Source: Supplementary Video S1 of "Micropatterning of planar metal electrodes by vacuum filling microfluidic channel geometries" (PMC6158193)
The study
The authors pattern planar silver electrodes on glass coverslips using PDMS microchannels as templates, then use them to apply electric fields to human cancer cells held in microwells. The electrodes are interdigitated, opaque and coated with the polymer PEI; the PDMS microwells are cylindrical, about 300 µm in diameter.

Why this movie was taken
It follows a single cell in a microwell aligned to interdigitated electrodes while a field is applied. It is a composite, single-panel view: brightfield (grey), GFP expressed in the cytoplasm (green) and a nuclear stain, Hoechst 33342 (blue). The paper's experiments used an alternating voltage (10 V peak to peak, 1 MHz) with a small DC offset; the exact setting here is not stated. The cell line is also not stated for this movie: the text names both MCF7-GFP and BE-GFP (colon carcinoma) cells. The printed clock gives seconds of field application, 0 to 160 s over 17 frames. Stated field of view 409.6 × 409.6 µm (the file is 512 × 482 pixels, so may be cropped).

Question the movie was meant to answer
What happens, if anything, to the cell's appearance and to its two fluorescence signals while the field is applied?

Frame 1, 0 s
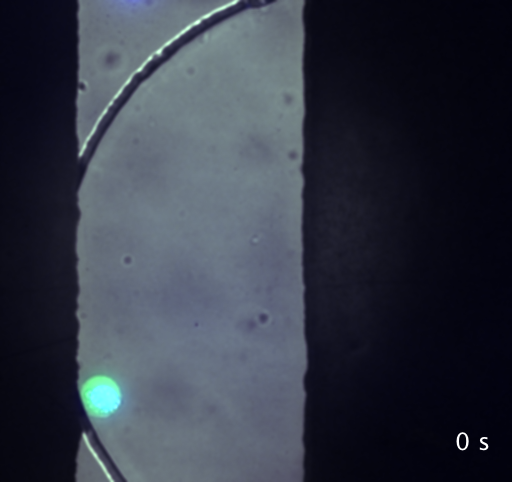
The system is a single human cancer cell, suspended and unspread, confined in a PDMS microwell over the gap between two opaque silver electrodes. Its plasma membrane is a thin insulating barrier that holds in proteins, including cytoplasmic GFP, and maintains ion gradients and volume. A field adds an induced voltage across that membrane, largest at the poles facing the electrodes. If this voltage is high enough, lipid pores open (electroporation), and ions, water and eventually proteins can cross. At 1 MHz the membrane charges only partly each half-cycle, so a DC offset could matter, both by charging the membrane and by driving electrode chemistry. GFP therefore tests whether the membrane retains protein, while Hoechst, bound to DNA, follows the nucleus. Because Hoechst 33342 enters living cells, its presence does not indicate death.

At 0 s the cell appears intact: it is round and smooth-edged, with bright GFP retained up to its border. Its large, off-centre nucleus is Hoechst-bright and slightly granular, leaving a crescent of cytoplasm. Taking the well as 300 µm, the cell is roughly 19 µm across. It rests where the well wall meets one electrode's edge, where the field should be concentrated. A blurred Hoechst signal outside the well is probably another cell's nucleus.

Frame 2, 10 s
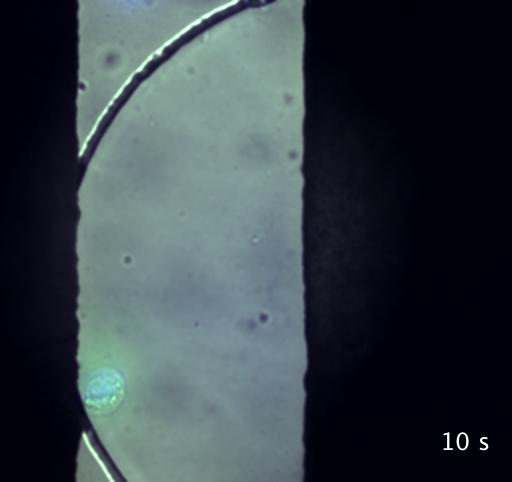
The cell's plasma membrane has failed as a barrier to protein within 10 s. Most of the cytoplasmic GFP has left the cell, and a diffuse GFP cloud now lies in the medium around it. Bleaching could dim the cell but could not make that cloud. The cloud reaches roughly 45 µm along the nearby electrode edge and 35 µm across the gap, which fits diffusion of free GFP for several seconds. Its lopsided shape is partly set by the corner the cell sits in, because the well wall blocks one side and the opaque electrode hides another, though uneven release or fluid flow could add to it.

The cell still has a thin, rounded outline and is about 10% larger and more oval, so it was permeabilised rather than torn apart. Electroporation is the likely cause: ions enter through pores and water follows, swelling the cell. Electrode chemistry from a DC offset could contribute. Granules that were already faintly present in brightfield, probably organelles, now stand out beside the nucleus inside a nearly clear rim. The nucleus has lost at least half of its Hoechst signal, while the Hoechst signal outside the well has lost about a third. Bleaching or display scaling may explain the shared part, but the cell's extra loss suggests dye leaving DNA or a change in the nucleus.

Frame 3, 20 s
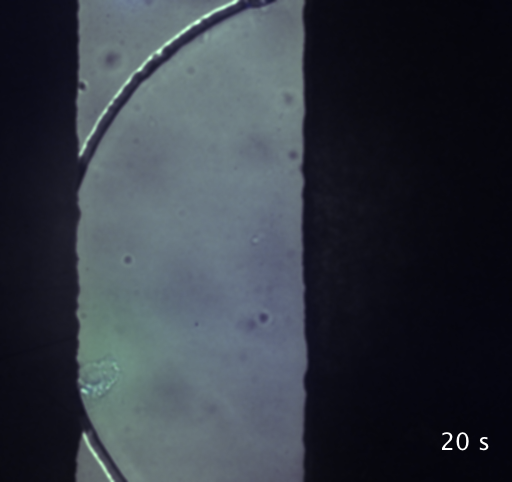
The cell has gone from leaking to structural collapse. Its smooth, swollen outline has given way to a smaller, ragged, granular remnant, so the plasma membrane has probably ruptured. Once proteins escape, nothing osmotically holds the cell open. What remains is probably organelles, cytoskeleton and internal membranes.

The released GFP continues to dilute, forming a broader, weaker cloud, and the remnant is hardly brighter than the medium around it. The remnant has also moved about 5 µm along the electrode edge, the way the cloud leans. Fluid flow or a direct field force on the debris could cause this.

The nucleus has lost nearly all its Hoechst signal: under a tenth is left, while the Hoechst signal outside the well still keeps about a third. Bleaching or display scaling shared by both therefore cannot easily account for the whole loss. Dye may have left the DNA, the DNA may have spread out, or electrode-driven pH change or silver ions may have quenched the dye. An oval outline lies near where the nucleus was, but the last weak Hoechst signal follows the granular band beside the electrode rather than filling that oval, so calling it the nucleus is uncertain.

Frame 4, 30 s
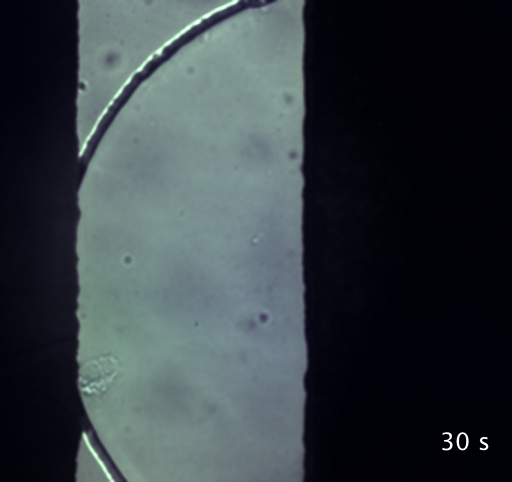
The cell has passed its fast phase: it has already collapsed, and what it released is now mixing passively. GFP no longer forms a distinct plume around the remnant. Only a shallow gradient is left, strongest beside the remnant and along its electrode, and fading toward the opposite one. Free GFP should diffuse roughly 100 µm in 30 s, about the width of the gap, so this flattening needs no further release. The brightening across the whole gap is not good evidence of extra GFP, because it also appears outside the well wall.

The remnant keeps its ragged, granular form but goes on creeping, about 2 µm along the electrode in 10 s, so whatever moved it earlier still acts and it is not firmly stuck to the PEI-coated surface. Thin outlines now enclose two rounded compartments above the granular band. They are probably internal membranes, such as vesicles, folds or an emptied nuclear envelope, since neither has a clear Hoechst signal. No smooth outer border returns, so the membrane has not visibly resealed. Hoechst outside the well is now weak too, so bleaching or display scaling accounts for part of that loss.

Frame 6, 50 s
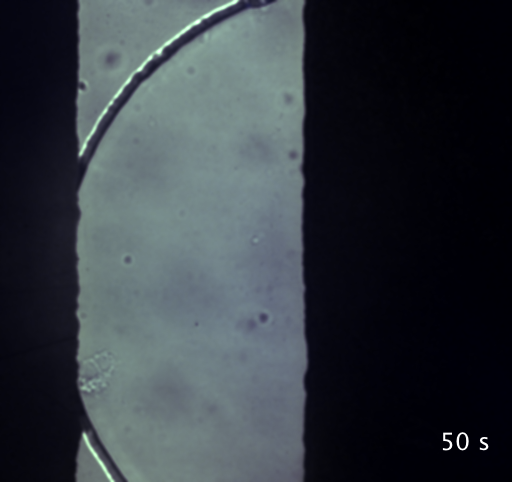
The ruptured cell's remnant is creeping as one piece along the electrode edge while the protein it released disperses. Its granules and its thin outlines move together by about 1.7 µm in 20 s, and the side facing the gap draws in by about 1 µm, so a connected mesh of membrane and cytoskeleton is probably being pulled. Weak flow or a field force near the electrode edge could do this; specks elsewhere in the well stay still. Brightfield contrast falls only a little, which suggests slow loss of loosely held material, although slight flattening could also lower it.

The two rounded compartments remain, separated by a thin line. The one nearest the electrode may be the emptied nuclear body, but without a Hoechst signal it could equally be a swollen vesicle or membrane fold.

The released GFP has almost lost its gradient, fading along the electrode by 40 s and further by 50 s. Diffusion would now carry it across the gap and up into the well, though bleaching may help. No fresh plume appears, so the cell has little soluble GFP left to release.

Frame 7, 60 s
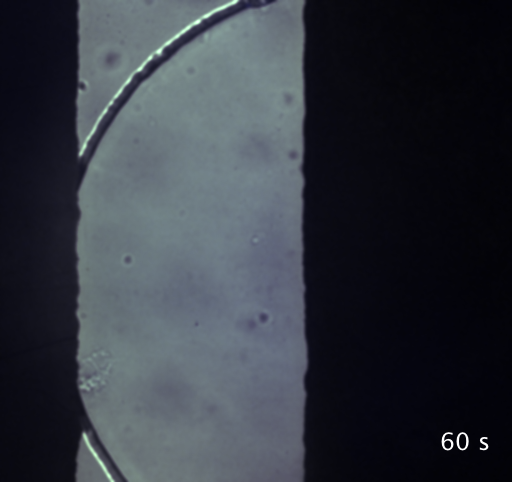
The ruptured cell's remnant keeps its internal structure and continues to creep along the electrode edge, by about 1 µm in 10 s. The thin line between the two compartments is still there and the granular band keeps its pattern, so the membrane framework inside has not visibly fragmented. The outlines on the side facing the gap have become fainter and more beaded, with gaps. Thin membrane there may be breaking up slowly, although a small loss of contrast could look the same. No Hoechst signal marks a nucleus in either compartment.

The granules move with the rest of the remnant rather than staying fixed, so the debris is loosely held and behaves as one connected body. The drift also brings the remnant closer to the opaque electrode, which can hide part of it, so not all of the apparent shrinkage is lost material.

Residual GFP signal fades broadly across the gap with no new plume. Dilution into the well's depth fits, but the area outside the wall dims as well, so bleaching or display scaling probably contributes.

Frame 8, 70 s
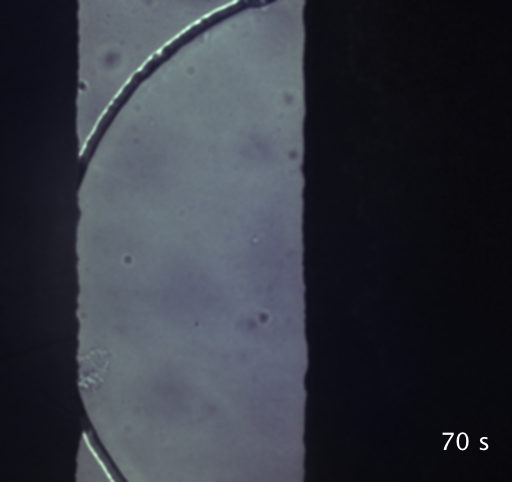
The dead cell's remnant is moving faster along its electrode: it shifts about 1.5 µm along the edge and nearly 1 µm toward the metal in 10 s. Its granular band and the thin line between its two compartments move together, so a cohesive mesh of membrane and cytoskeleton is probably being drawn toward the electrode edge, where the field is strongest. A field force on the debris or local fluid flow could pull it. Part of the inward movement of its visible border comes from this shift, because the opaque electrode hides what slides over it. The border facing the gap is thin and beaded, which fits slow loss of loose material, but it is too ragged to suggest a resealed plasma membrane. No Hoechst signal marks a nucleus.

Residual GFP signal drops a little further across the gap with no new plume. The area outside the wall drops too, so bleaching or display scaling probably contributes alongside dilution. Late changes in the remnant are therefore far slower than the initial GFP release and collapse.

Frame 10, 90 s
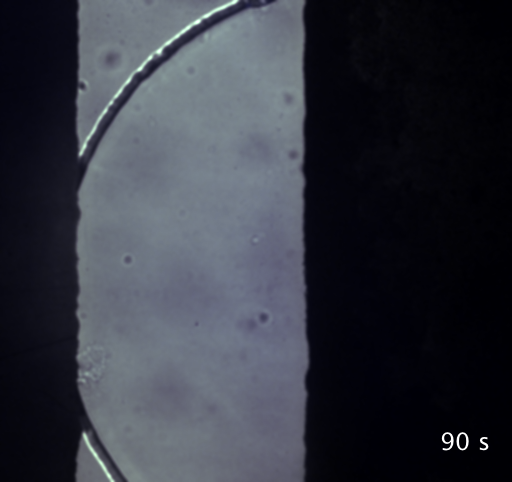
The dead cell's remnant is still creeping along and toward its electrode, about 2.5 µm along the edge in 20 s, while other specks in the well stay put. The steady speed argues for a persistent pull, such as a field force on the debris or slow flow near the electrode edge, rather than a single slip. Fewer coarse granules show and the beaded border facing the gap draws in, leaving a smaller, lacy patch, probably a mesh of membrane and cytoskeleton. Some material may have dispersed, but some has probably slid out of view over the opaque metal. The thin line between the two compartments persists.

Electrode chemistry now becomes visible. The opposite electrode's edge draws back by several tenths of a micrometre along much of its length, and patches of that electrode begin to transmit light, whereas the electrode beside the remnant does not change. One-sided loss of metal suggests silver dissolving at an anode under a net DC current, which would make the remnant's electrode the cathode.

GFP-channel signal barely changes at 80 s and is lower by 90 s, equally outside the well wall, so this is background or display variation rather than new release. No Hoechst-marked nucleus returns.

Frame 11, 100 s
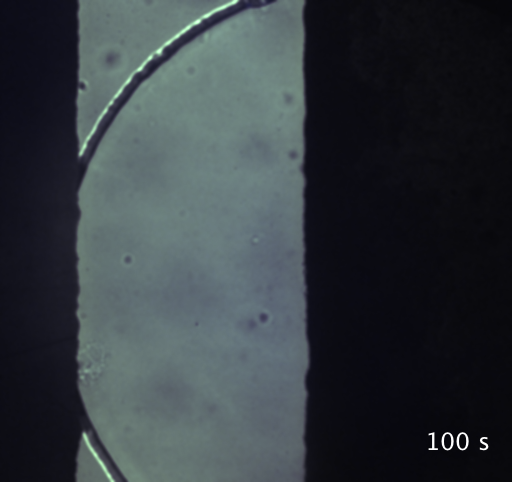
The dead cell's remnant keeps its lacy form but is still creeping, about 1.3 µm along the electrode edge in these 10 s, so the pull on it has not stopped. The thin border facing the gap looks fainter and more broken, while a few coarse granules remain close to the metal. The loose mesh of membrane and cytoskeleton may be losing a little material, but its contrast hardly falls, and part of it may lie over the opaque electrode.

The opposite electrode continues to lose its edge, in places now about 0.7 µm back from where it began, and more of that electrode transmits light. This supports continuing one-sided electrode chemistry while the remnant moves, and a net DC current could in principle drive both.

The GFP-channel signal rises across the whole gap, but it rises equally outside the well wall and has no plume centred on the remnant. This is probably background or display variation rather than protein from a cell that has already emptied. No Hoechst-marked nucleus reappears.

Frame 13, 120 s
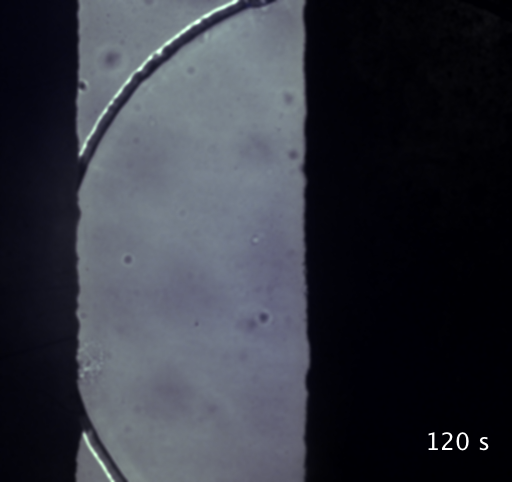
The dead cell's remnant comes almost to rest. It creeps another 0.7 µm along the electrode edge by 110 s but only about 0.25 µm by 120 s, and its lacy outline and granules otherwise keep their pattern. What is left is probably a poorly soluble residue of membrane and cytoskeleton. It may now be caught on the PEI coating, or the force that moved it may have weakened.

The opposite electrode's retreat slows over the same 20 s, reaching about 0.9 µm along most of its edge, and the well wall now shows through its far corner, so metal there has thinned enough to pass light. That the remnant and the electrode slow together suggests that the current driving both may be falling, though timing alone does not prove it.

GFP-channel signal stays nearly level to 110 s, then drops across the whole gap by 120 s. The drop is the same outside the well wall, so it is mainly a background or display change, and it supports the view that the 100 s rise was not new GFP release. The remnant shows no distinct GFP or Hoechst-marked nucleus, and no sign of recovery.

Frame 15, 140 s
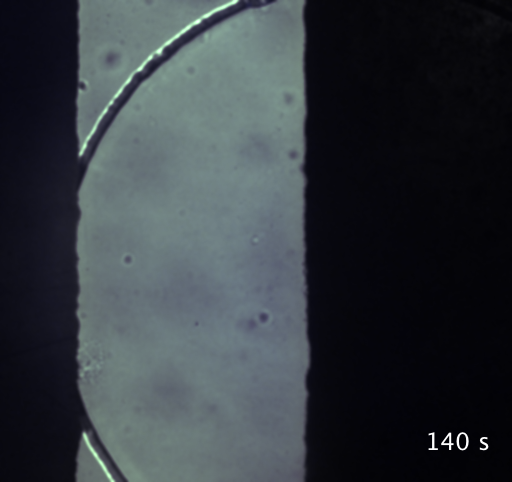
The dead cell's remnant is essentially unchanged over these 20 s, which supports the near-stable state reached at 120 s. The lacy patch shifts by only about 0.2 µm, with the same sparse granules close to the metal and a faint, broken edge facing the gap. The residue may simply be insoluble and stuck. The opposite electrode's retreat has also nearly stopped, however, so a weaker drive is an equally good explanation, and the movie does not report the current. With no intact plasma membrane left to charge, the field has no cell left to permeabilise.

GFP-channel signal rises across the gap by 130 s and stays raised at 140 s, but it rises equally outside the well wall and does not peak at the remnant. This is again most likely background or display variation, because a cell emptied within the first 20 s has no evident store of GFP to release. No Hoechst-marked nucleus returns.

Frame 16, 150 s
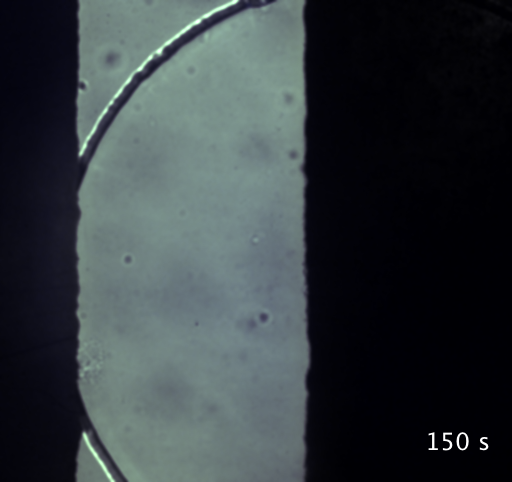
The dead cell's remnant does not visibly change over these 10 s. Its lacy patch keeps the same place and extent beside the electrode, with the same sparse granules near the metal, so the stable state seen since 120 s continues. The residue is probably insoluble membrane and cytoskeleton, now at rest on the surface. Nothing visible is being carried along, so there is no sign of a flow strong enough to move debris.

GFP-channel signal becomes slightly stronger by nearly the same amount everywhere in the gap, near the remnant, far from it, and outside the well wall. A cell still releasing protein should brighten its own surroundings first, so this even change is background or display variation rather than new release. No Hoechst-marked nucleus or closed cell border returns, so nothing suggests recovery.

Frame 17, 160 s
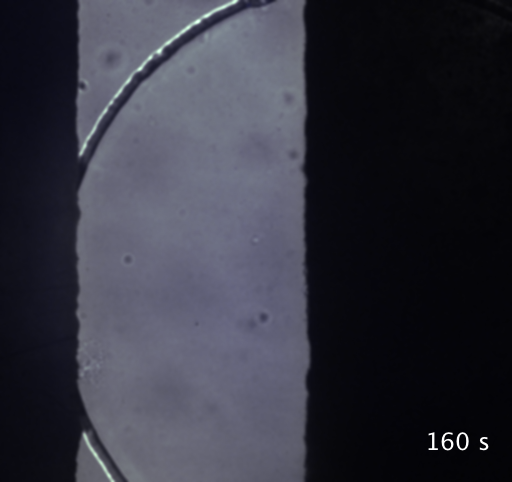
The dead cell ends the recording as the same stable, lacy residue beside the electrode. Its granules keep their places and look only slightly fainter, a difference small enough to come from contrast. With no closed border or Hoechst-marked nucleus, it shows no sign of recovery over the 160 s.

GFP-channel signal drops across the whole gap within 10 s, outside the well wall as well as inside. Protein already mixed through the well could not vanish that fast by diffusion, so this is most likely a background or display change. It supports reading the 130-150 s rise the same way, rather than as late release.

Overall, the cell lost its protein barrier within 10 s and collapsed by 20 s. From 30 s its debris crept about 9 µm along the electrode, nearly all of it by 110-120 s. Irreversible electroporation fits the early order. Electrode chemistry is a real rival, because the opposite electrode lost about 1 µm of its edge while the cell's own electrode did not, which suggests a net DC current. In other electroporation chips, alkali at the cathode lyses cells and the field worsens this (PMC4677314). That metal loss became clear only after the cell had collapsed, however, and with no unexposed cell or pH signal the movie cannot separate the two.

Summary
A cell's plasma membrane insulates it, retains protein and controls its volume. An applied field adds voltage across this barrier; enough opens pores, letting ions, water and protein cross. At 0 s, this suspended cancer cell is round, with cytoplasmic GFP retained and a Hoechst-bright nucleus, beside an electrode edge where the field should be concentrated. By 10 s, most GFP has escaped into a surrounding cloud, while the cell remains rounded and about 10% larger. By 20 s, it has collapsed into a ragged, granular remnant with almost no Hoechst signal, probably through membrane rupture. By 30 s, GFP forms only a shallow gradient, as expected from diffusion, perhaps aided by flow. From 30 to about 110 s, the remnant creeps steadily, about 9 µm along the electrode and a few micrometres toward it, while granules and border grow sparser; some material probably disperses and some slides out of view over the opaque metal. Thin internal outlines persist throughout. Meanwhile the opposite electrode's edge recedes. From 120 to 160 s, the residue hardly changes. Later GFP-channel fluctuations also occur outside the well wall, so they are background or display changes. No recovery appears.

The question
The cell loses its protein barrier, collapses and does not recover. The movie answers the question clearly for appearance and GFP, but only partly for Hoechst and cause. The 0 and 10 s frames show retained GFP becoming an extracellular cloud, which bleaching cannot explain. The 20 and 30 s frames show collapse and mixing; 30-110 s shows slow creep of the debris, and 120-160 s a stable residue. By 20 s under a tenth of the cell's Hoechst signal is left, against about a third in a signal outside the well, so shared bleaching or scaling explains only part, but this does not prove DNA loss. Irreversible electroporation fits best, but without an unexposed cell, electrode chemistry or other field-related damage cannot be excluded.

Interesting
1. The cell releases GFP before its outline collapses. Pores may pass protein while the cortex still supports its shape, before further swelling or cytoskeletal failure. The order is fairly certain, the mechanism is not. Test with millisecond imaging, a membrane dye, an actin reporter and osmotic protection by sucrose.

2. Hoechst disappears from the cell faster than from what is probably a second nucleus outside the well. Dye loss, DNA spreading, pH change or silver quenching could explain the extra loss, while bleaching could explain the shared part. Confidence in a biological contribution is moderate, because the comparison nucleus is blurred and may also be damaged. Test with histone-RFP, a membrane-impermeant DNA dye and field-off controls.

3. The opposite electrode's edge recedes by up to about 1 µm, mostly between 60 and 120 s, and parts of that electrode become translucent, while the cell's electrode does not change. The remnant's creep slows as the retreat slows. The metal loss is fairly certain; that it is anodic silver dissolution under a net DC current, which would put the cell beside a cathode, is probable; that one current drives both is a guess. In other electroporation chips, cathodic alkali lyses cells and the field worsens it (PMC4677314). Test with AC without offset, reversed polarity, inert electrodes, and silver and pH indicators.

